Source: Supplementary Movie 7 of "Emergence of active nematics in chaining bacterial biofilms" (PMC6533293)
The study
The authors grow Bacillus subtilis whose cells stay attached end to end in chains, film the colonies from early stages, and compare them with mechanical simulations to ask how growth, friction and elasticity shape them. Most films are on agar; this one is in liquid.

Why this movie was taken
Growth in liquid removes friction with an agar surface. The wild type suppresses biofilm formation in liquid LB, so strain BAK50 is used: it carries sinI, which initiates and maintains chaining, under an IPTG-inducible promoter (100 µM IPTG), and GFP from the Pveg promoter (white in these greyscale images), which shows the bacteria. A drop of suspension was placed between two glass slides 100 µm apart at 21 °C. Fluorescence stereomicroscope, single panel, one frame every 15 min; the printed clock (h:min:s) runs from 01:15:00 to 64:00:00 in the usable frames. The paper says exposure was adapted to colony size, so brightness may not be comparable over time. No scale bar.

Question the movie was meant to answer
How do the shape and arrangement of chained bacteria change as they grow in liquid?

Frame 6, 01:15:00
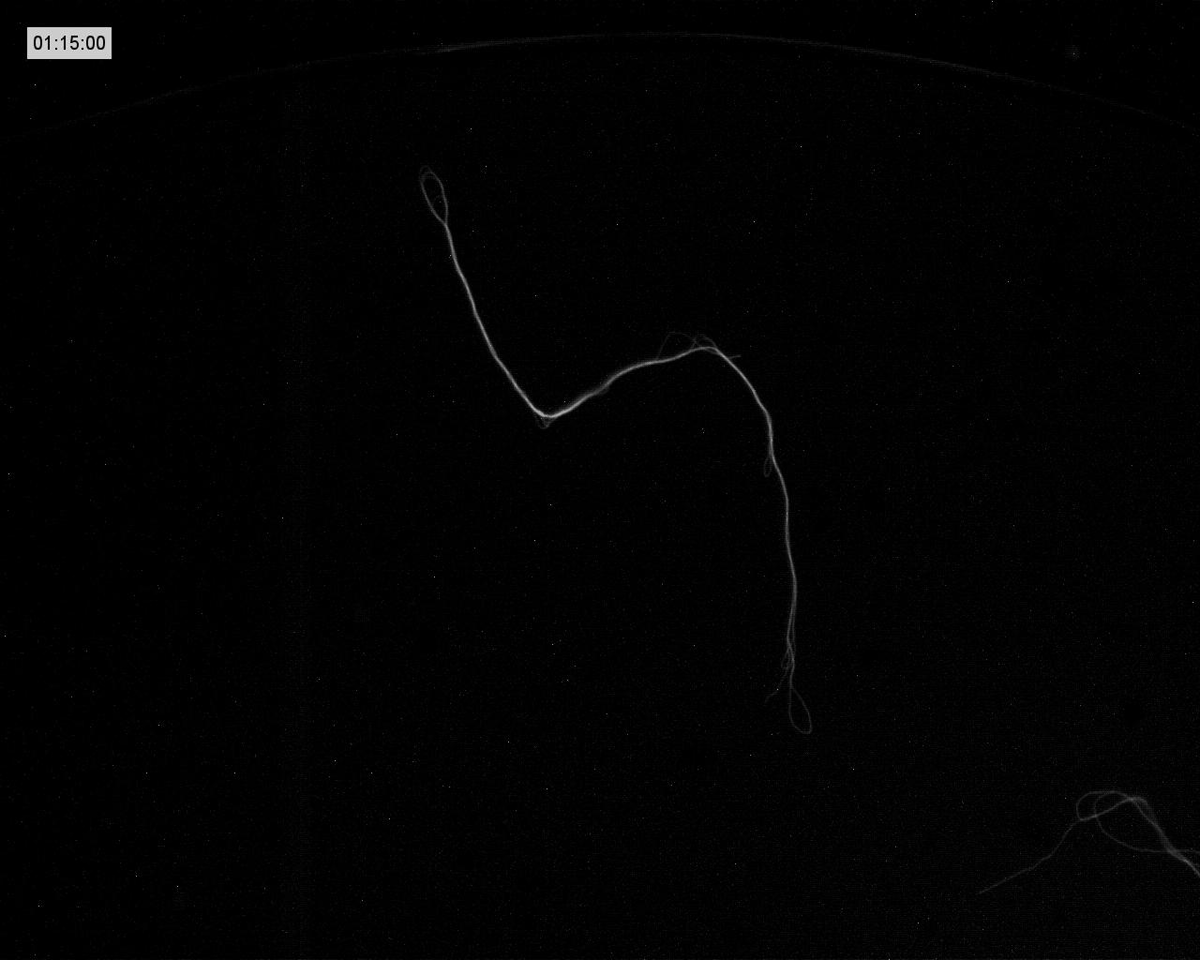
The system is a clonal population of Bacillus subtilis rods that grow and divide but stay joined end to end. Induced SinI binds and inhibits the repressor SinR. In other work, this frees the matrix genes and, through SlrR, shuts down the autolysins that normally cut sister cells apart after septation. Because every cell along a chain elongates, the whole filament lengthens along its length rather than only at its tips, and it behaves as a growing elastic thread. Without agar friction, mainly viscous drag, its own stiffness, contacts between strands and the two slides can resist that growth, so the film tests what shape the thread then adopts.

At 1 h 15 min the chains are already organised into a multistranded rope. Pveg-GFP shows a thick, continuous bundle that ends in closed loops at both ends, as expected if a chain has doubled back and paired with itself. Thin loops and frayed strands leave its sides, and it bends sharply at one point, where a small loop sits. A second, looser bundle lies nearby, inside the arc that is probably the drop's edge. The folding, and probably some twisting, therefore began before this frame; whether twist drove it cannot be resolved here.

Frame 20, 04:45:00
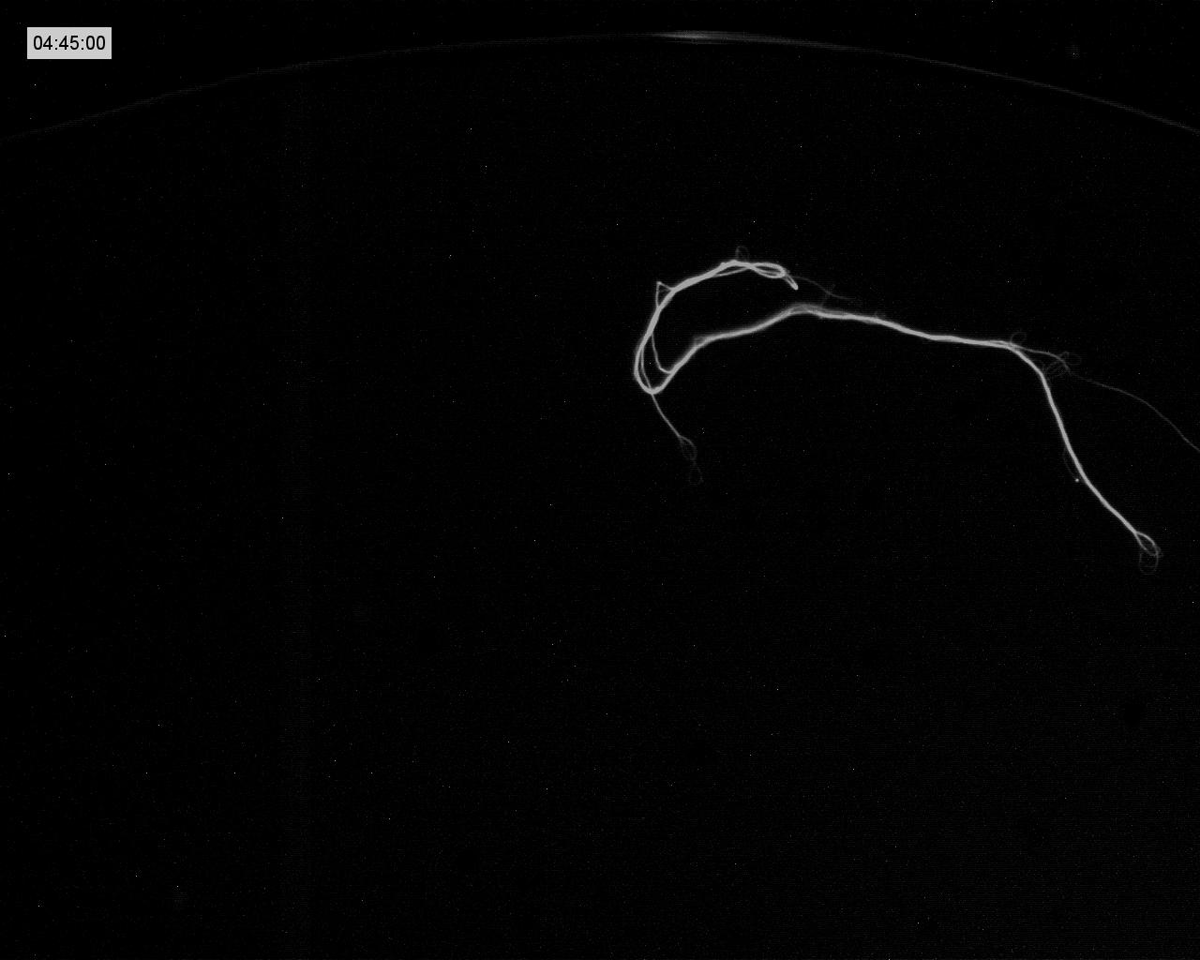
The rope is now packing its growing length by folding on itself and winding its own arms together. Within the first 15 minutes it bent into a hairpin whose arms crossed below a closed loop, and by 1 h 45 min the arms had paired. By 2 h 30 min the paired stretch was a thick rope with two free arms still splayed. By 4 h 15 min the arms had largely been gathered in and the rope's end had curled into a second loop. It is now a thick hooked bundle with small loops and loose strands at its ends.

The rope's total Pveg-GFP signal has about tripled, rising smoothly with a doubling time near 2.2 h, yet its end-to-end span is slightly shorter. If signal follows biomass, the added chain length has gone into doubled strands. A lone chain of the same strain in a companion liquid film doubles its length at a similar pace, about every 2.4 h. The first fold therefore took far less than one doubling, which suggests release of stored bending or twist. In *B. subtilis* macrofibres, growth-linked twist drives similar writhing and supercoiling. A separate bundle also drifts in and out of view, so flow probably carries the rope about and may have helped bring the arms together.

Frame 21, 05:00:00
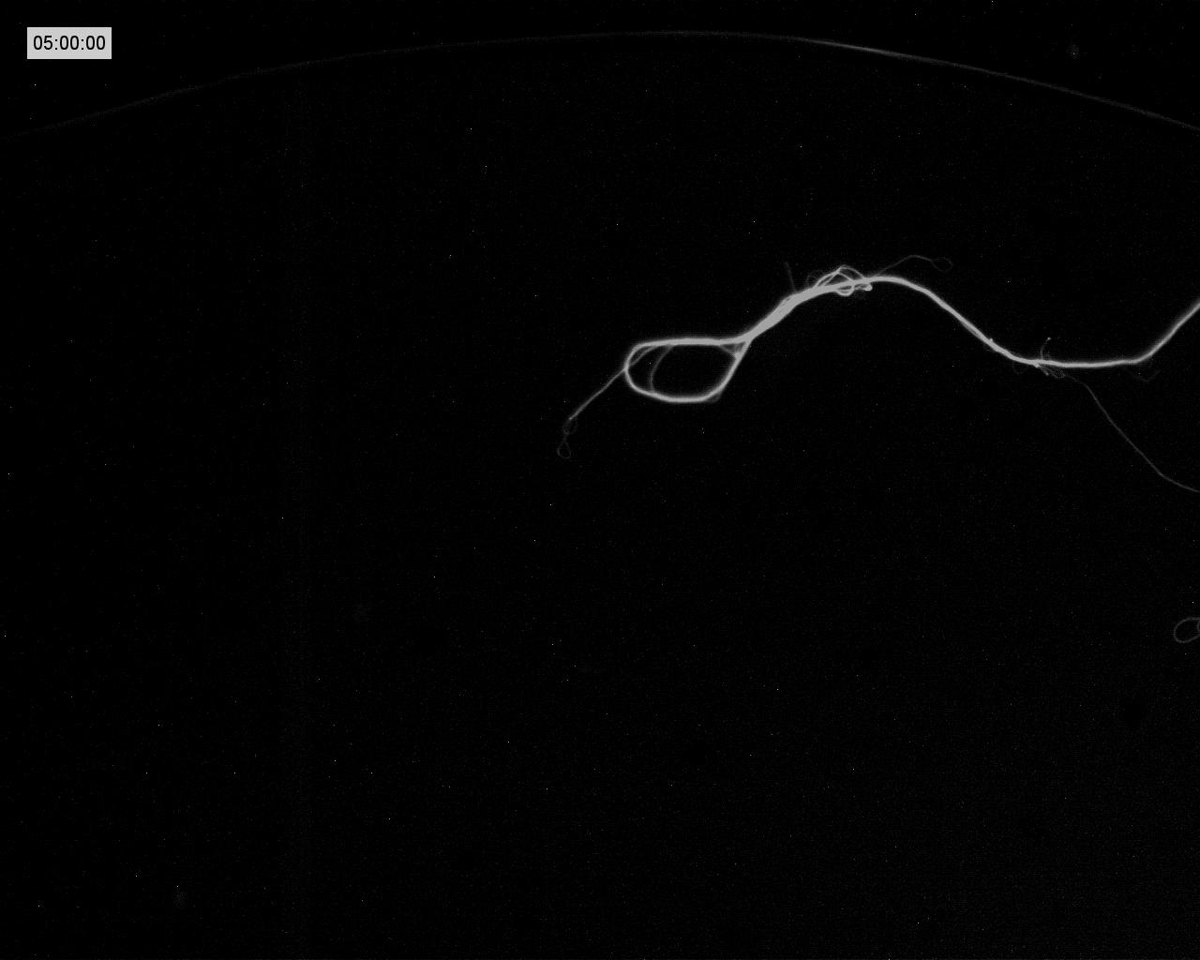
The rope has closed its own hook. At 4 h 45 min the short arm curved back beside the long arm with a gap between them. Fifteen minutes later the two lie together as one thick stretch, with the short arm's small loops tangled onto the long arm and a wide closed loop left at the old bend. This is the earlier hairpin-and-pair step repeated on a thicker rope. The loop probably stays open because the multistranded bundle resists tight bending.

Growth alone is too slow to close such a gap at 21 °C, so the arms were probably drawn in by stored twist or bending, or pushed by flow, and then held by entanglement or matrix adhesion. The far arm has also swung over, reversing its bend near the frayed node, which may be a flexible joint. That swing could be growth-linked rotation or drift. The far end now lies outside the field, so elongation cannot be judged here.

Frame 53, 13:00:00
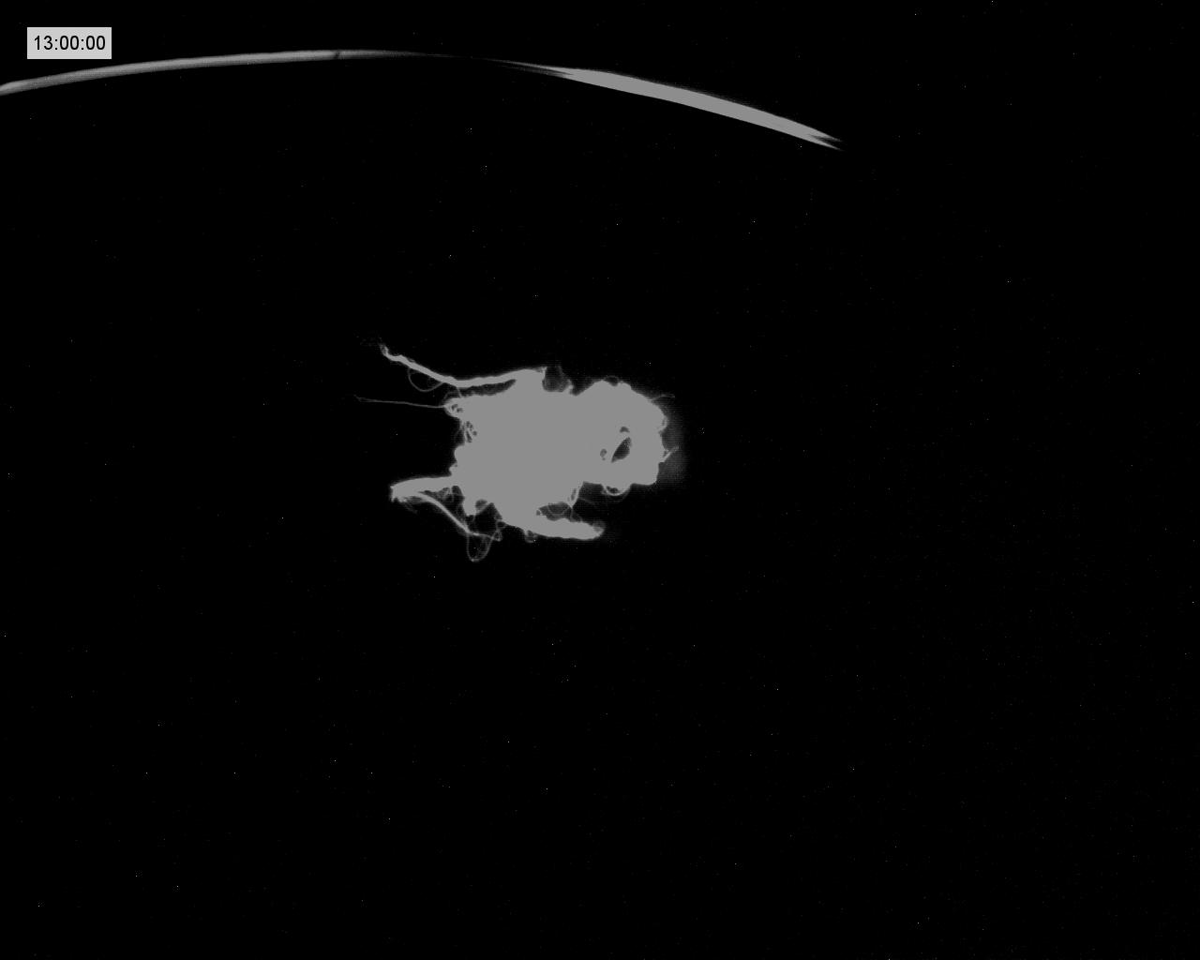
The chains have turned a long rope into a compact tangle by repeating the fold-and-pair step on ever thicker ropes. By 6 h 15 min one arm had doubled into a narrow hairpin, and by 7 h 45 min the rope was bent into thick, paired limbs. The limbs merged into a knobbly cable by 9 h, with a free arm turned back onto it. The cable then shortened fastest: its span more than halved between 9 h 45 min and 10 h 45 min as the remaining long arm folded in, and by 11 h 45 min it was a clump. Now only a few looped rope ends project.

The wide loop of 5 h did not vanish but tightened. Within an hour it was a small eye at the rope's tip, still marked by its thin trailing strand, and an eye remained there at 8 h 45 min. Pairing that zips along the two arms toward the bend, as in a twisted cord, would produce this, and the last eye may mark the tightest bend the bundle tolerates.

Growth probably adds length throughout, while twist, buckling and strand-to-strand adhesion pack it sideways; matrix may be the glue, but it is unlabelled. Saturated GFP increasingly hides the internal arrangement and makes biomass hard to judge.

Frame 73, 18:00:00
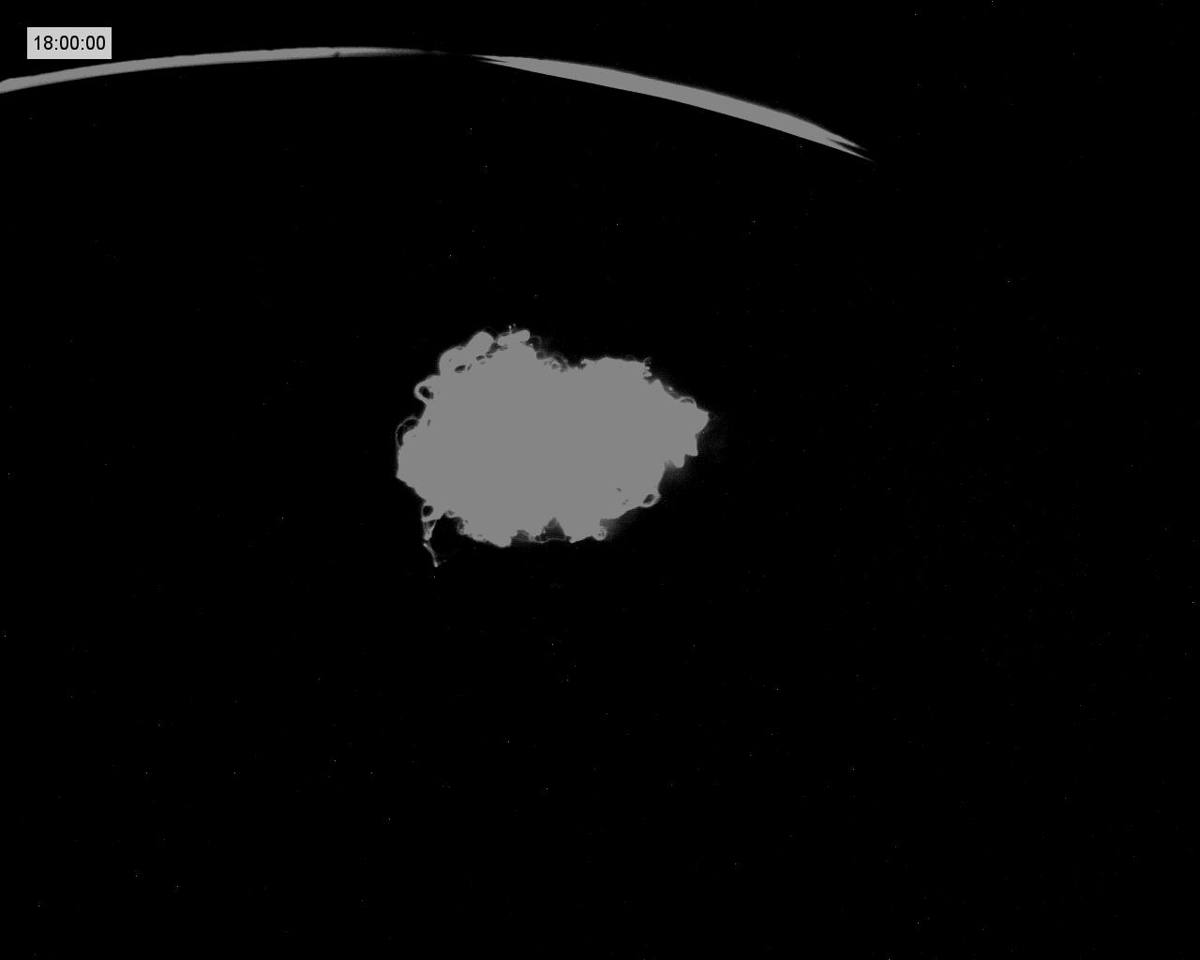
The chains have reeled in nearly all their free ends, and the tangle now fills out as a compact, lobed clump. One remaining arm repeats the earlier folding on a smaller scale. It swings outward by 14 h 45 min, kinks by 15 h 30 min and zigzags by 16 h 15 min; its middle then touches a short looped stub and stays there, and within another hour the arm is gathered into loops against the clump. Contact that holds in this way points to entanglement or adhesion as the step that fixes each fold. Its contour appears longer in the zigzag, as if growth outpaced straightening, though some length may have been paid out from the clump.

A thin strand swings the opposite way from that arm, so rigid rotation of the clump cannot explain both movements; twist or swelling at their bases could.

The clump's outline enlarges by about 45% over the 5 h, consistent with continued growth and not packing alone, although gathered arms and flattening between the slides contribute. The large hole seen at 13 h is closed off by 13 h 30 min and side pockets shrink, but saturated GFP could hide gaps that remain inside. Small loops now fringe its rim, probably from chains buckling outward where neighbours no longer confine them.

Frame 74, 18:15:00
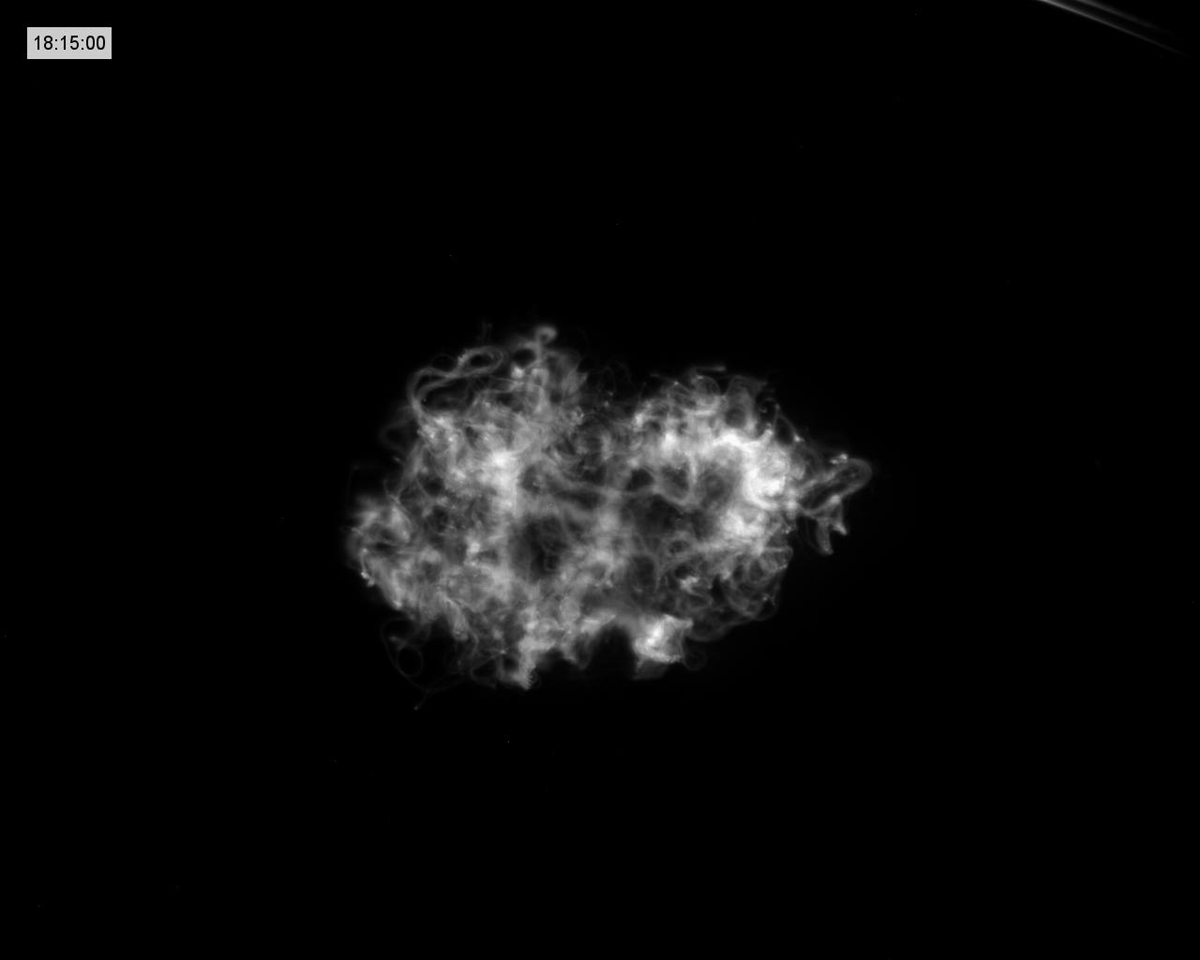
The chains probably did little in these 15 minutes, but the tangle's internal architecture is now visible: it is an open, three-dimensional mesh of looped multistranded bundles, not a solid mass. The apparent enlargement is a change of magnification of about 1.6-fold, since the distance to the drop's edge grew by the same factor as the clump, and its lobes, lower notch and trailing strand keep their relative places. It is therefore not growth or swelling.

With Pveg-GFP no longer saturated, bundles bend, cross and double back throughout, framing dim pockets with few chains in the light path. The brightest regions are probably where bundles stack most thickly, rather than where cells express more GFP. Bending stiffness and entanglement probably keep the pockets open, leaving liquid space that might help nutrients reach inner cells. At the rim, hairpins and curls resemble the early rope's folds, which suggests the same folding persists across sizes.

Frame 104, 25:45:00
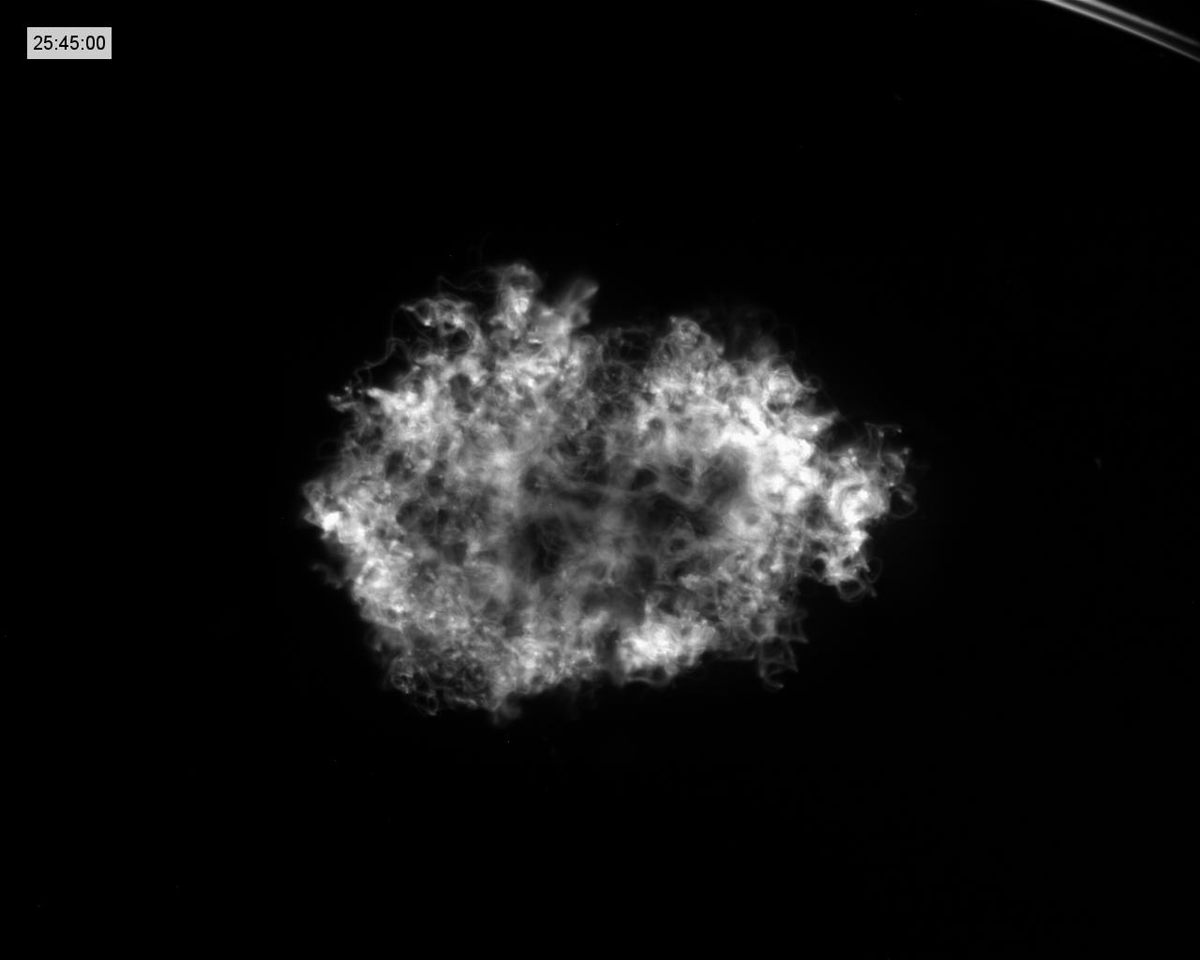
The tangle is now growing mainly at its rim, while its core appears nearly jammed. The central bundles and dim pockets keep their positions and spacing for 7.5 h, so this enlargement, unlike the last, is real. Outer chains add length and crumple: the large loop on the flank facing the drop's edge coils tighter and breaks up into curled tufts by about 22 h, the notch on the opposite flank fills, and the hairpin at the tip of the long axis becomes a knotted lobe.

The outline spreads fastest between about 20 and 23 h, at roughly 7% of its area per hour, then more slowly as the rim also gains finer, denser curls, as if lengthening chains increasingly buckle among their neighbours. The whole outline gains about 50–60% in area. Unrestricted growth at the early rope's pace, doubling about every 2.2 h, would multiply the biomass roughly tenfold, so many cells have probably slowed and some new length is hidden in packing.

The deepest bundles lose a little Pveg-GFP signal by the end while the rim gains it, so one exposure change cannot explain both. Core cells may be short of nutrients or oxygen, which weakens my suggestion that the pockets feed them well. Mechanical confinement could also hold the core still, and an early fall this small cannot separate the two.

